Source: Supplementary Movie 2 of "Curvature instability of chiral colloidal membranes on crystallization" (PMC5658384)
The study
The authors use purified filamentous M13KO7 viruses, chiral rods 1.2 µm long and 6.6 nm wide, which the non-adsorbing polymer PEG causes to assemble into flat membranes one rod-length thick. They study how the state and shape of these membranes depend on polymer concentration and temperature. There are no cells in the sample.

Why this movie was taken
Cooling raises the osmotic pressure of PEG, so temperature can be used to change the attraction between rods while one membrane is watched. The sample is at an intermediate PEG concentration (22 mg/ml according to the text). Temperature is lowered from 30 to 15 °C and later raised back to 30 °C; the printed label gives the temperature. Single panel, a membrane seen face-on, greyscale, apparently differential interference contrast (DIC) without a fluorescent marker; shading reflects optical gradients and focus. The printed clock runs from 00:00 to 03:21, most likely min:s (units are not printed). Scale bar 15 µm.

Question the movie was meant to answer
Does the membrane's interior, edge or overall shape change as temperature is lowered and then raised, and if so where, how and how fast?

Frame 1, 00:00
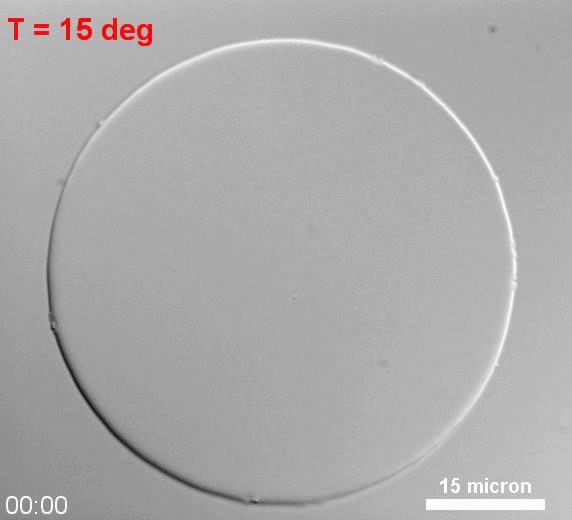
The M13KO7 viruses have packed side by side into a single sheet one rod-length (1.2 µm) thick, seen end-on, probably tens of millions of rods in a disc about 59 µm across. No enzymes or cells drive this: PEG is excluded from the gaps between rods, so its osmotic pressure pushes them together. In related colloidal membranes, rods stand along the membrane normal and diffuse as a two-dimensional liquid, while chirality, expelled from the interior, appears as twist near the edge. Exposed edge costs energy, so line tension rounds a fluid membrane.

Cooling raises the PEG pressure and should squeeze the rods closer. The experiment asks whether the packing then reorganises, in the interior or at the edge, and whether warming reverses it.

At the start, the membrane is a nearly perfect circle with a smooth interior, as expected for a uniform fluid sheet whose edge tension has relaxed its outline, though one still frame cannot prove fluidity. One tiny speck sits a few micrometres from the centre, possibly a defect or an attached aggregate. The rim is mostly smooth, with a few small irregularities that could be edge defects or attached virus aggregates. The label already reads 15 °C, so this may be the new set-point before sample and membrane have responded; any response is not yet visible.

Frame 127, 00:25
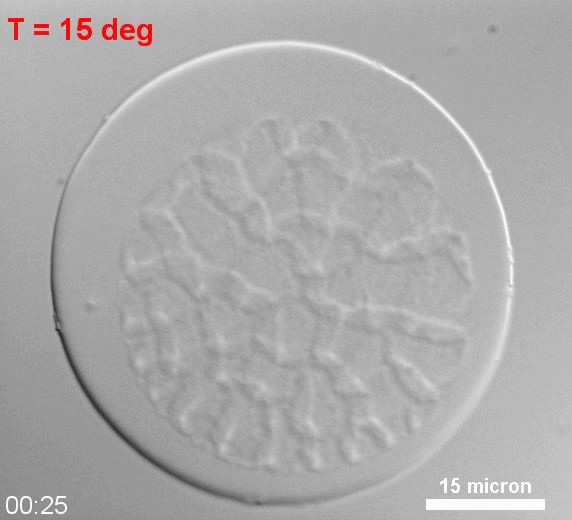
The membrane is changing phase from within. It stays smooth for about the first 8 seconds, then a single textured domain nucleates at the small speck near its middle, which probably lowered the nucleation barrier.

The domain widens from about 12 µm at 00:12 to 45 µm now, its front moving at a near-constant 1.3 µm/s. A sharp front, crossing a fluid that stays smooth ahead of it, points to a first-order transition. The steady speed suggests growth is limited by rods joining the front rather than by diffusive supply.

The rods behind it are probably locking into a crystal-like lattice, though DIC cannot show that order. In the same study's labelled-rod movie, rods in the interior of a membrane at 15 °C hold their places, whereas at 25 °C they wander. The branching, largely radial ridges are probably out-of-plane buckles: a domain from one nucleus need not contain boundaries between separately nucleated grains. The study's nearly achiral membrane orders without such ridges, so chirality probably drives them.

The whole disc has narrowed by about 1% yet remains round. The lattice may be denser, or the relief may simply take up area that a face-on view does not show.

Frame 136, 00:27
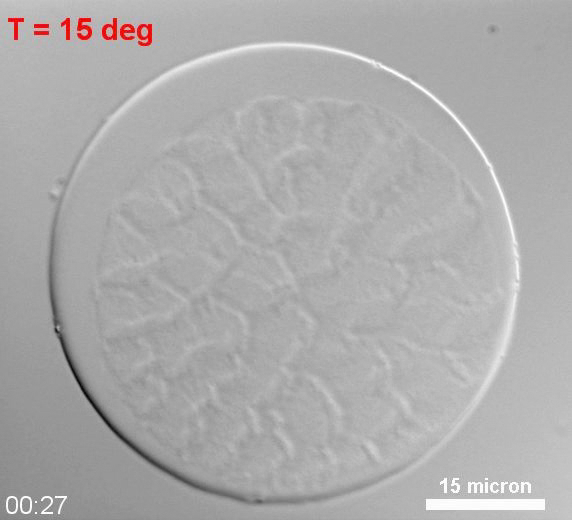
The ordered domain keeps consuming the fluid membrane. Its front now almost touches the rim on one side, while a smooth fluid crescent 5–6 µm wide survives on the opposite side. The domain has widened from 45 to about 50 µm, so the front moves at about 1.4 µm/s, close to its earlier pace, and its uneven gap to the rim fits an off-centre nucleus.

Behind the front, the relief itself is changing. Mainly in the last second, the broad ridges shrink to thinner, fainter lines; some vanish while others keep roughly their old course. Static grain boundaries would not do this, so much of the relief is probably out-of-plane buckling that flattens. It begins as the front nears the free edge, where the lattice could start to spread because less fluid surrounds it. A focus change could contribute to the fading.

The disc also becomes slightly oval, about 1–2% longer toward the side the front is reaching, and stops narrowing. The domain may be transmitting packing stress to the edge, but the change is barely above measurement error.

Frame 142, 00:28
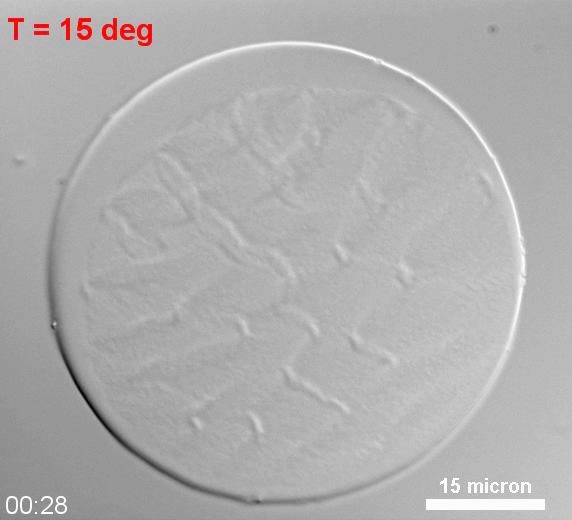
The membrane spreads and flattens as the ordered domain meets the rim. In about 1.5 seconds the disc's mean diameter grows from 57.9 to about 58.8 µm, roughly 3% in area, just as most ridges disappear. The buckles had probably stored this area out of plane, and the lattice unfolds once fluid no longer hems it in on that side. Ridges go first on the side nearest the nucleus, where the front is no longer distinguishable from the rim and the fluid is probably spent, and survive best toward the remaining fluid.

Opposite, the crescent thins from about 5.8 to 4.3 µm in places, while one nearly straight stretch of front barely moves and keeps about 8 µm of fluid.

The branched network breaks into a few short ridges and one long double ridge, leaving broad smoother areas with faint, roughly parallel bands. The persistent ridges may be defects. DIC favours some ridge orientations, so their shared direction is weak evidence.

The widening is uneven: rim irregularities beside the domain shift just over 1 µm, and the long axis now exceeds the short by about 4%. Probably the lattice's packing stress now outweighs the rounding pull of line tension.

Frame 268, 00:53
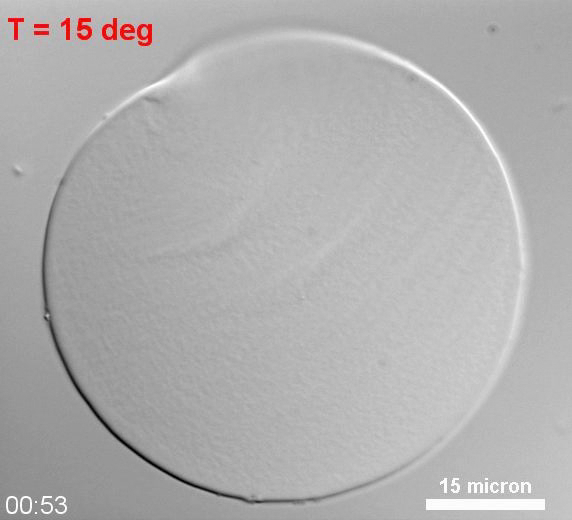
The membrane finishes ordering, erases most of its internal relief and settles into a lasting bent shape. By 00:32 the fluid crescent is gone and fine grain covers the disc. Most short ridges and the long double ridge have also gone, last of all beside the final fluid, so buckles fit them better than fixed grain boundaries.

As the relief flattens, the disc widens to a mean of 59.4 µm by 00:30 and holds there. Face-on, the ordered sheet thus covers about 3% more area than the fluid did, so the earlier narrowing was probably area hidden in buckles rather than densification. Tilted rods could account for the excess, but this is a guess. The disc is most oval, nearly 6%, at about 00:30, then relaxes to about 3%.

A kink forms in the rim beside the straight stretch of front where fluid had been widest. It reaches about 1.8 µm deep by 00:31, sharpens until about 00:36, then holds. Line tension would tend to round a fluid edge, so its persistence supports a solid-like sheet. The rim beyond the kink defocuses while the opposite rim stays sharp, indicating out-of-plane bending; in another membrane of this study that also ordered from one nucleus, the sheet likewise ends flat locally but bent overall. Faint arcs facing the kink, fading slowly, are probably shallow folds around this stress site.

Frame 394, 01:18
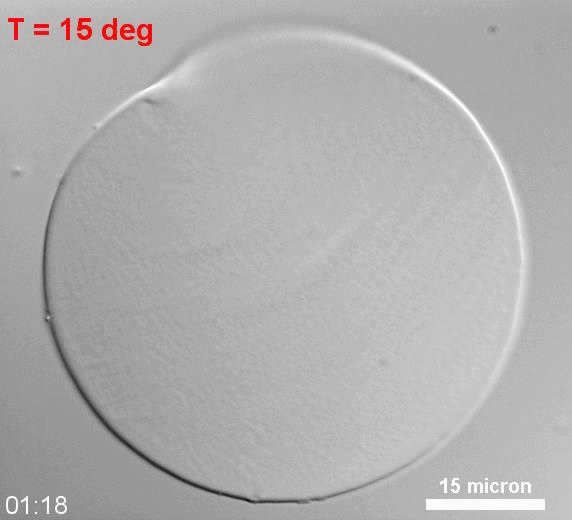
The ordered membrane has reached a nearly steady state at 15 °C, with only slow stress relaxation left. The disc stays about 60 µm wide and the kink neither heals nor deepens over 25 seconds, against roughly 20 seconds for the front to cross the sheet. Line tension is therefore still unable to round the outline, as expected if the lattice resists shear.

The arcs facing the kink keep fading. The inner one is almost gone, the outer one broader and fainter. This supports shallow folds flattening as rods slip or shift defects. A slight focus drift softens the rim, but the fine grain stays visible, so defocus alone probably does not erase the arcs.

Between 01:03 and 01:07 a small rim particle beside the kink shifts about 3 µm away from it, then drifts back about 1 µm, while other rim marks hold position. It probably slid along the edge, so it need not report lattice flow. This fits a mobile edge: the same study reports that rods at the rim of a solid membrane keep diffusing while interior rods are fixed.

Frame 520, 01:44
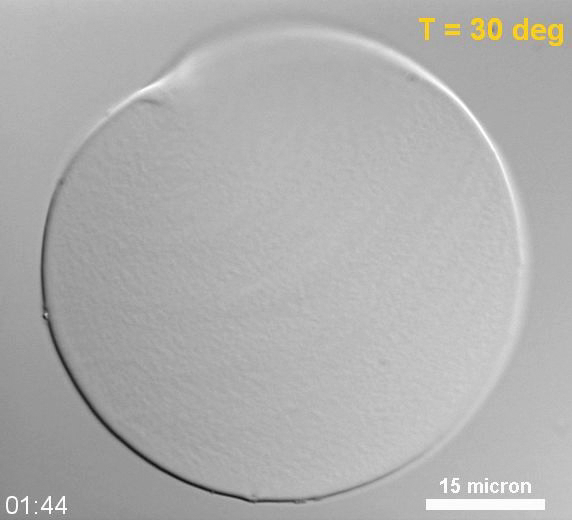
The membrane keeps its ordered, solid-like state even though the set-point changed to 30 °C at 01:24. Weaker PEG pressure should eventually loosen the lattice, yet after 20 seconds the fine grain still fills the disc and no smooth fluid region opens in the interior or at the rim. The kink persists, so line tension still cannot round the edge, and any widening beyond 60 µm is within measurement error. The sample may still be warming, or the lattice may survive above the temperature at which it formed; this movie cannot yet separate thermal lag from true hysteresis.

The arcs are fainter by 01:44, continuing the earlier relaxation, though slight defocus near the kink may contribute. The mobile rim particle slides about 2 µm back toward the kink, starting before the label changes and finishing by about 01:33, while neighbouring marks barely move. This favours sliding along the edge rather than lattice flow, and does not signal melting.

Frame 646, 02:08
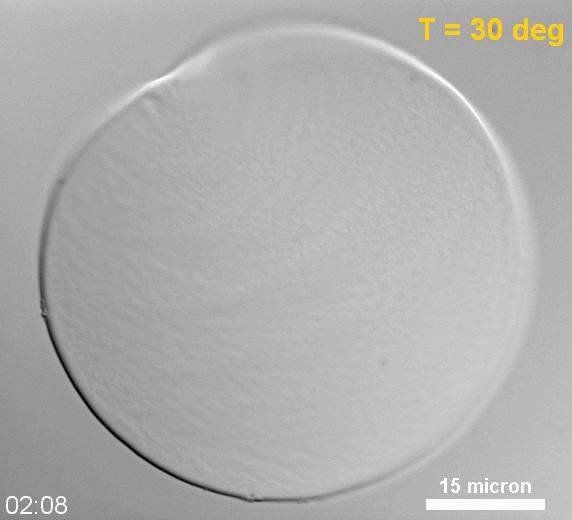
The membrane has begun to respond to warming, but by wrinkling and bending rather than visibly melting. From about 01:56, faint ripples gradually join the fine grain, and by 02:08 many run roughly inward from the rim, with short folds beside the kink. No sharp front or smooth fluid zone appears, unlike during ordering.

Weaker PEG pressure probably lets the rods spread apart while the lattice still holds shape. If rods near the edge loosen first, the rim gains length faster than the interior and compresses into radial wrinkles; DIC's directional sensitivity makes that pattern tentative. The disc seems 1–2% wider, though its blurred rim limits that estimate. Defocus grows beside the kink and along the far rim while the lower rim stays sharp, suggesting increased out-of-plane bending.

The kink shifts about 1 µm and softens slightly, but line tension has not erased it. The arcs briefly sharpen at 01:48 before fading, so their apparent loss at 01:44 was partly a focus effect.

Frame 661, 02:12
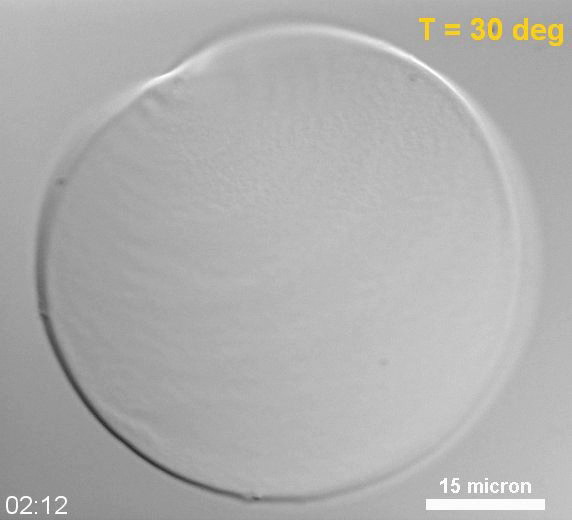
The membrane still holds most of its ordered texture, but its margin may be starting to loosen. Along the lower-left rim, a faint irregular line running roughly parallel to the edge becomes visible from about 02:10. By 02:12 it is a short ridge about 7 µm long, with a smooth strip about 2 µm wide between it and the rim. Rods at the edge have fewer neighbours, so the lattice could plausibly melt there first, with no need for nucleation in the interior. The strip could then be fluid, or the ridge may simply be another buckle; it is too small and faint to decide.

Elsewhere the ripples seem weaker, but focus jumps just before 02:12: the lower rim blurs while grain nearer the kink sharpens. That fading is therefore not evidence of melting, and the opposite focus changes fit a sheet that is still tilted or bent. The kink and nearby rim particle barely move, so line tension has not yet visibly rounded the outline.

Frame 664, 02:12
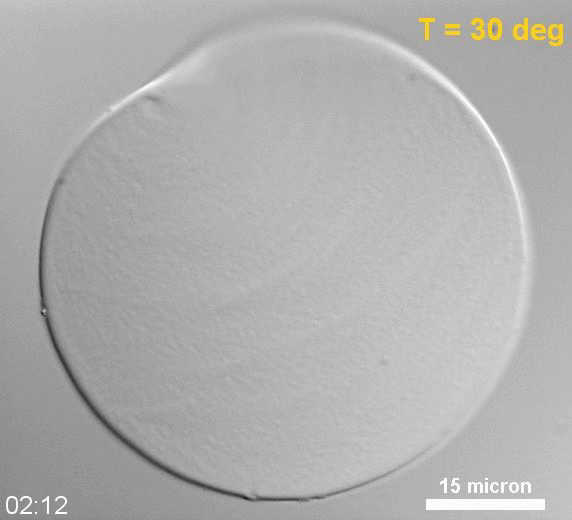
The membrane remains ordered and solid-like, with no sign yet that the lattice is melting. The clock stays at 02:12, so less than a second has passed, and most of the difference is a change of focus. With the sheet sharper, fine grain is again visible over most of the interior, including areas that had looked smooth, and a broad faint arc facing the kink reappears, so that fold has not fully relaxed.

The edge-parallel ridge and smooth strip at the lower-left rim are now indistinct, with grain reaching close to the edge. This weakens my suggestion that the margin had begun to melt; a shallow buckle or a focus effect now fits better.

The lobe beyond the kink blurs while most of the remaining rim sharpens, supporting a sheet bent out of plane there. The kink and a short, nearly straight stretch of lower rim persist, as if shear resistance still outweighs line tension.

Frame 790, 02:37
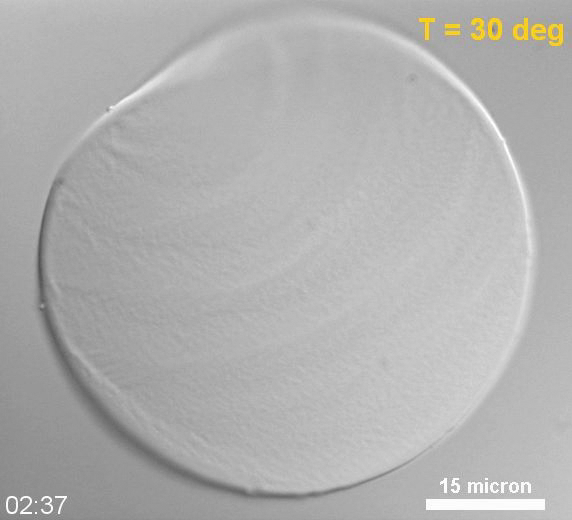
The membrane is still solid-like, and warming is bending and folding it rather than clearly melting it. From about 02:18 an uneven line parallel to the lower-left rim becomes distinct, and by 02:37 it follows about 30 µm of rim. Outside it, only the outermost 1.5 µm or so looks as smooth as the fluid did; farther in, the strip still carries lattice grain. That thin smooth band may be a softened edge, but the rim beside it blurs, which also hides grain. A margin curling or buckling out of plane therefore explains the line better than a melting front, and no front can be tracked.

The core keeps its grain and still transmits stress: arcs facing the kink grow clearer and spread, probably as shallow folds. The kink opens into a longer, straighter stretch without rounding out. The outline there lies slightly farther inside a circle than before (about 2.9 against 2.6 µm), so line tension has not begun to win. The flat lower rim does round slightly, perhaps from bending or from local softening.

The disc remains wide, at about 60.5 µm on average, so no area is being given up. The set-point has read 30 °C for over a minute, so either the sample warms slowly or the lattice survives above the temperature at which it formed.

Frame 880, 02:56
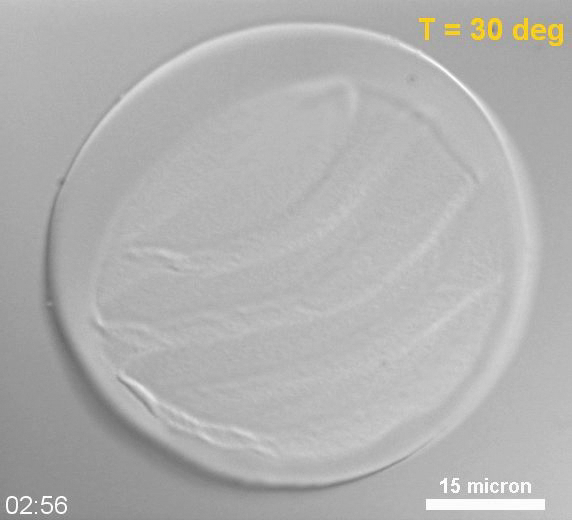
The membrane is melting from its edge inward. For about the first 9 seconds the lattice only strains further, and the arcs sharpen into long folds. A smooth strip then opens inside the former kink, and by 02:56 a continuous fluid margin, about 4–10 µm wide, surrounds a grainy, ordered core. At the top, the front retreats at roughly 0.7 µm/s, about half the ordering speed.

Edge rods have fewer neighbours, and in this study's labelled solid membrane they keep diffusing, so melting can probably start there without an internal nucleus, whereas ordering began near the middle. By about 02:50 the kink has rounded out, and brief undulations along the lower-right rim at 02:52 are gone by 02:56. Line tension can evidently reshape the outline once the margin flows. The disc's mean diameter falls from about 60.5 to 59 µm, as if the fluid covers less area face-on than the ordered sheet, although the blurred rim makes this tentative.

The core remains solid-like, with angular corners and persistent folds, several ending at corners or notches. The lower-left line, now a bright double ridge, has moved inward with the core boundary; it is probably a buckled solid margin rather than a simple front.

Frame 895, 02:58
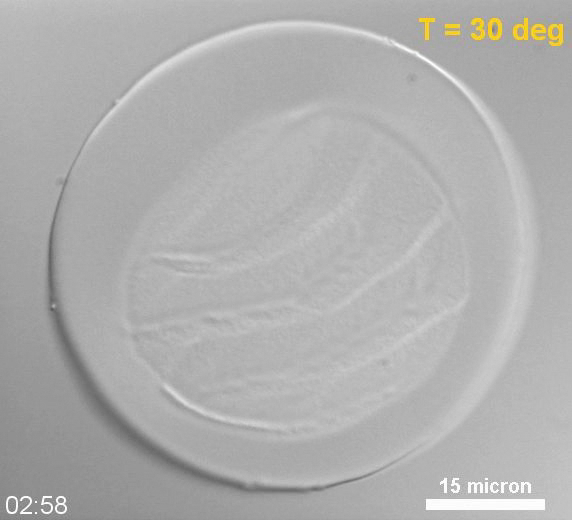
The membrane's ordered core is melting inward faster, as rods along its whole boundary leave the lattice for the fluid. In about 2–3 seconds the core shrinks from roughly 51 to 43 µm across, and the smooth margin widens to about 7–13 µm. Its front retreats at roughly 1–1.5 µm/s, up from 0.7 and now close to the ordering speed, perhaps because the sample is still warming.

The core is being consumed rather than contracting: the main folds stay nearly in place while the front cuts their ends away. The whole disc keeps a mean diameter of about 59 µm over these seconds. That does not show that lattice and fluid are equally dense, because folds hide some of the lattice's area from a face-on view.

The core's outline smooths as its top notch disappears, yet corners survive where two long folds meet the front, so the remaining lattice still holds stress. The double ridge at lower left merges into one smooth line along the retreating boundary, so that solid edge has probably relaxed most of its buckling.

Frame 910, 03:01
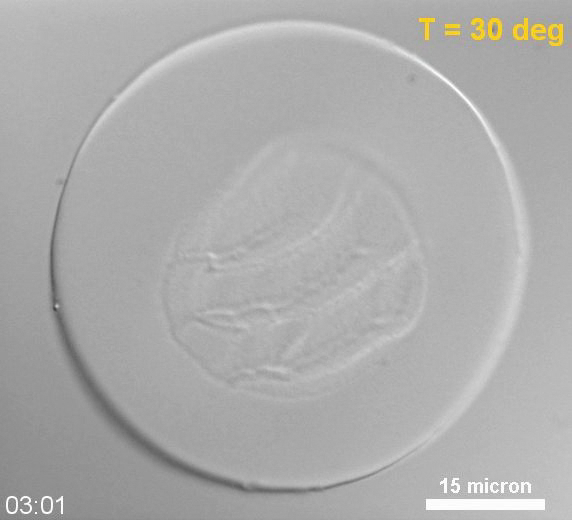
The fluid keeps consuming the ordered core. In about 3 seconds the core shrinks from roughly 43 to 33 µm across, an average front speed of about 1.5 µm/s. That is no longer clearly accelerating and nearly matches ordering, so rods are probably leaving the lattice about as fast as they joined it.

The folds stay within a micron or two of their old lines while the front trims their ends, again favouring consumption over contraction.

The remaining lattice rearranges its stress. The bright lower-left ridge vanishes within about a second, while the left ends of the folds break into short, forked ridges, some stopping short of the boundary. Probably the melted surroundings no longer clamp the lattice, so long folds collapse into local buckles. The outer rim is now nearly circular, about 59 µm wide, as expected for line tension acting on fluid, though refocusing contributes.

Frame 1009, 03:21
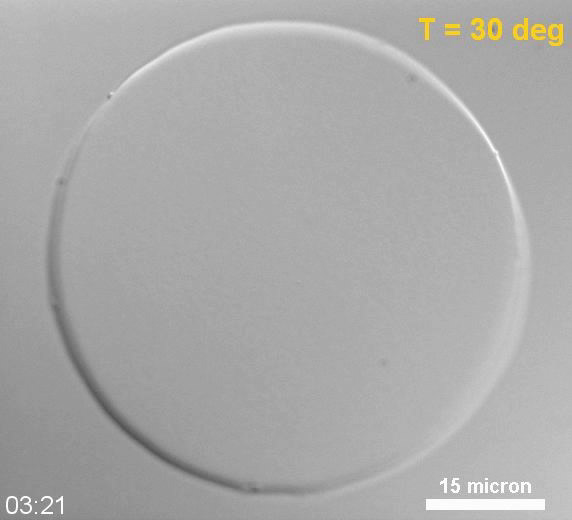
The membrane finishes melting and returns to a uniform fluid, so its ordering is reversible. The core shrinks from about 33 µm to 17–21 µm by 03:05 and to a 3 µm remnant by 03:08; by 03:09 no lattice is visible. Its front averages 2–2.5 µm/s, faster than ordering, so my suggestion that melting had stopped accelerating was premature. Continued warming, or the core's growing curvature, could speed the final loss.

As the core shrinks, its long parallel folds give way by 03:05 to nested, curved folds that partly follow the boundary, so the remaining lattice reorganises its buckling before dissolving. A tiny speck outlasts the lattice beside the last remnant and fades only near the end. Relative to the disc it lies within about half a micrometre of the speck where ordering began, so it is probably the same particle, still held in the membrane.

For more than 10 seconds the disc stays smooth and nearly circular, about 59 µm wide, close to its starting width. Line tension has therefore erased the kink, and little membrane area was lost. The ordered sheet was the wider state, so the area it gained face-on is reversed too. The long delay before melting still cannot separate hysteresis from thermal lag.

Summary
PEG is excluded from the gaps between the virus rods, so its osmotic pressure holds them side by side in a sheet one rod thick. At 00:00 (label 15 °C) the membrane is smooth and round, as expected for a fluid whose line tension minimises its edge. About 8 seconds later a textured domain nucleates at a speck near the middle. Its sharp front advances at about 1.3 µm/s and fills the disc by 00:32, probably as rods lock into a crystal-like lattice. Between 00:26 and 00:30, as the front meets the rim, the early buckles flatten and the disc widens from about 57.8 to 59.4 µm. A kink in the rim persists, so the sheet now resists line tension.

The label changes to 30 °C at 01:24. The membrane first wrinkles (from 01:56) and folds. Melting is first clear at the edge, inside the kink, at about 02:46, and a continuous fluid margin surrounds the core by 02:56. The front accelerates from about 0.7 to 2–2.5 µm/s, and no lattice remains by 03:09. The kink has rounded out by about 02:50, and the membrane ends smooth, nearly circular and about 59 µm wide, as it began.

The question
Yes: interior, edge and shape all change, and the changes reverse. The movie answers this clearly for where and how fast, and partly for mechanism. Ordering spreads outward from near the middle in about 24 seconds (smooth at 00:00, grainy and kinked at 00:53). On warming, the membrane stays grainy at 02:08, has a fluid margin around an ordered core at 02:56, and is smooth at 03:21. The sharp fronts fit a first-order transition. DIC cannot show lattice order or rod tilt, but in the study's labelled-rod movie interior rods wander at 25 °C and are fixed at 15 °C. Sample temperature is not recorded, so thermal lag, hysteresis and the transition temperature remain unresolved. The cooling step itself precedes the first frame.

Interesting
1. Ordering starts inside, whereas melting starts at the edge. In the study's labelled solid membrane, rods at the rim are reported to keep diffusing, so the edge may be a ready-made fluid that needs no nucleus; twist there is a likely reason. A broken membrane melted at 45 °C in another movie also rounds its margin while its core stays grainy, so the order is not peculiar to this disc. Polarised-light maps of edge twist and repeated cycles would test the cause, and cycling would show whether the same speck, which survives melting, nucleates again.

2. The kink forms beside the last fluid to order and survives over a minute. It may record stress frozen in as the lattice closes. Another membrane that ordered from one nucleus also ends with a kinked rim beside its last fluid, so I am fairly confident of the pattern, less so of the cause. Varying the cooling rate while tracking labelled rods beside the closing front would test this.

3. The lattice buckles while it grows inside fluid, flattens and widens as it reaches the free edge, and folds again on melting. Fluid around the lattice may hem it in, so that relaxing needs a free edge. Chirality probably drives the buckling, because the study's nearly achiral membrane orders without ridges; uneven heating remains an alternative for the folds on warming. Height maps taken during ordering and slow, uniform melting, for different mixtures of left- and right-handed rods, would show how much area the relief hides.

